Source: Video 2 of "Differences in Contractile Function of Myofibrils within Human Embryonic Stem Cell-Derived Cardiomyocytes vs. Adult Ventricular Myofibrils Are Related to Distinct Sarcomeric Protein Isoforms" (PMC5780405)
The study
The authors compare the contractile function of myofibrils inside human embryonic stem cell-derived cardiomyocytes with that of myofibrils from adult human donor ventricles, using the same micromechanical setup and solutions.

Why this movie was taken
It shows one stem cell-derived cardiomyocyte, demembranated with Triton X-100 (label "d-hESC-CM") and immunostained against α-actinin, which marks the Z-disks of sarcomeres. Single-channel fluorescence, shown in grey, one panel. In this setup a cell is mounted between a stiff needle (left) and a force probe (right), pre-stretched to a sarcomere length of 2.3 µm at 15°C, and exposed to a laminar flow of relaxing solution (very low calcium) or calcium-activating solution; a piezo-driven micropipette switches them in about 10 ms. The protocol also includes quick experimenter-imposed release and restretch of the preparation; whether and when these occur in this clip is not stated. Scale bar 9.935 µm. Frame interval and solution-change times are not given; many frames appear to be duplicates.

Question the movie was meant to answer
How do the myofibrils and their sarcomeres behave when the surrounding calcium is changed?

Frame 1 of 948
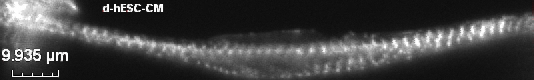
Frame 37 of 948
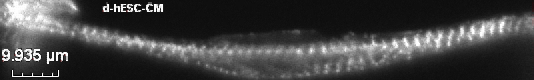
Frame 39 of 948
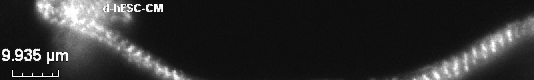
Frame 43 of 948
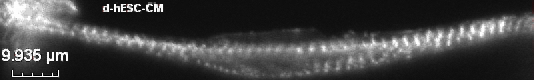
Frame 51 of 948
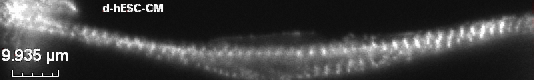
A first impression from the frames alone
Sarcomeres that were longest at rest shorten most, so contraction seems to even out lengths on this side. Seen: sarcomeres at the nuclear edge rest at about 2.45 µm and settle at about 2.24 µm, while those nearest the probe stay close to 2.22-2.25 µm. The gradient in shortening (about 9%, 4%, 1%) could therefore be convergence on a common length rather than strong sarcomeres beating weak ones. After relaxation the nuclear-edge group is still about 5% short (about 2.33 µm), so this side ends more uniform than it began. Established: on the ascending limb, longer cardiac sarcomeres produce more active force, and longer ones also carry more titin tension, so both would favour equalisation. Inference: the long resting group may be left over from mounting or pre-stretch, and the first contraction resets it. Caution: only a few groups were measured, absolute spacings near the probe are uncertain by about 0.1 µm, and the stretched needle side need not follow the rule.

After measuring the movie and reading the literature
Sarcomeres near the nucleus shorten most, but unequally
In one demembranated stem cell-derived heart cell given calcium once, the six sarcomeres measured beside the nucleus on the force-probe side shortened more on average than eleven nearer the probe, so the two group averages met, but single sarcomeres did not settle on one common length.

Limits first: this is one cell and one activation. Repeat cycles and the other nuclear edge, which the claim needs, cannot be tested here, and rest length is confounded with position.

The reader proposed that, between nucleus and force probe, the longest resting sarcomeres shorten most, evening out lengths. The group pattern is real. The lower edge strand goes from 2.43 to 2.24 and ends at 2.31 µm, close to the reader's values. All six edge sarcomeres average 2.53, 2.29 and 2.38 µm; eleven nearer the probe average 2.33, 2.28 and 2.31 µm. Six of six edge and nine of eleven far sarcomeres shorten, with overlap between groups. The overall spread falls from 0.255 to 0.213 µm.

Convergence of single sarcomeres is not supported. Rest length correlates with shortening across 19 sarcomeres (r = 0.51), but not once position is held fixed (0.01), whereas position still does (-0.56). That contrast is softer in other sets (0.15 vs -0.41 with 20; 0.17 vs -0.24 with 16), and within the six edge sarcomeres position predicts nothing while length shows a weak, non-significant trend (r = 0.42, p = 0.41). The far eleven show no clear trend. Length-matched edge sarcomeres shorten about 9% against 3%, but with three against five and p = 0.07. Two adjacent edge sarcomeres, both about 2.7 µm at rest, shorten 6% and 18%; the five long edge sarcomeres spread from 0.136 to 0.177 µm. After relaxation the edge spread is back at 0.20 µm, so "ends more uniform" holds only modestly, for the whole side.

Seen in the displacement map: the nuclear segment moves about 1.1 µm toward the probe with little net length change, the edge shortens, the far side stays almost still, and the needle side yields. Inferred: a position-dependent force imbalance, with differences between sarcomeres on top. Its cause is untested, and a length or titin contribution remains plausible; I give the positional reading about even odds.

In the only usable comparison, ten interior sarcomeres of the adult bundle start almost equal and diverge (0.025 to 0.112 µm); their length trend is not significant (r = 0.38, p = 0.28).

The passages, figures and supplement read give no individual lengths during activation. Nearest known is PMC10808998, where activated myofibrils become less uniform; PMC7235410 reports later evening and PMC13574337 a tug-of-war. Only the nuclear-edge location, in one cell, is left as new.

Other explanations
1) Length-dependent equalisation (the reader's). FOR: group means meet; clean-set SD falls about 17%; r about 0.5; neither of the reader's own refuting conditions is met for the whole side; the short sarcomeres over the nucleus (2.0-2.2 µm) and nearest the probe change little; within the edge six the length trend is positive (n = 6, p = 0.41). AGAINST: partial r 0.01-0.17 in the larger sets; no clear trend in the far eleven; the five long edge sarcomeres spread out; poorly resolved needle-side intervals of 2.5-2.8 µm lengthened 1-3%. About 30%, as a contributor.
2) Strength differences between individual sarcomeres, fixed or stochastic. FOR: 6 vs 18% in equal-length neighbours; mixed MLC-2 isoforms are reported for such cells, not per sarcomere. AGAINST: does not by itself predict the edge-to-far group difference. Needs repeat cycles, which the clip lacks. About 15% as main cause.
3) Measurement artefact or regression to the mean: position noise is too small and the edge effect survives five read heights. About 3%.
4) Out-of-plane tilt: in-plane sag is handled by path length, tilt is unmeasured. About 2%.

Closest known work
Nearest: PMC10808998 (opened, passages): rabbit psoas myofibrils, 20 myofibrils and 412 sarcomeres, three cycles. Same: individual rest vs active lengths, non-random pattern. Differs: skeletal, longer lengths; authors report non-uniformity always rises on activation and long sarcomeres tend to get longer.
PMC7235410 (opened, passages): whole skeletal muscle; lengths become more uniform during held contraction after an initial perturbation.
PMC13574337 (opened, passages): hiPSC cardiomyocytes on gels; tug-of-war between sarcomeres, mostly stochastic on soft and increasingly static on stiff substrates; no nuclear-edge pattern in the passages read.
PMC9013801 (opened, passages): guinea-pig cardiomyocytes; variability about 1.3-fold greater at end-systole, regardless of central or peripheral region.
PMC5638554 (opened, passages): model in which actin-titin interaction evens half-sarcomeres on the descending limb.
PMC5725405 (abstract only): in vivo lengths less uniform on activation.
Left as new: only the location, i.e. in this one demembranated cell most probe-side shortening sits beside the nucleus.

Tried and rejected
Fixed-height Z-disk picks on the far side gave false length scatter (tilted Z-lines); replaced by a curved-axis profile. Upper-strand intervals at x 324-373 were dropped because strands overlap; the unreliable peaks there were mixed (2.12->1.92, 2.47->2.49, 1.84->1.99, 2.41->2.40, 2.00->1.69 µm). Interval x 379 (-3.6% shortening, i.e. lengthened) is left out of the clean 19 but is in the n = 20 and n = 16 sets; including it weakens the position effect. Needle-side intervals used only for sign of strain. Video 4: tracking failed after about frame 201, and the high r of 0.82-0.96 came with mis-tracked first intervals, so ten interior ones were used. First tracking run gave no output. No exact duplicates in the every-second-frame set.

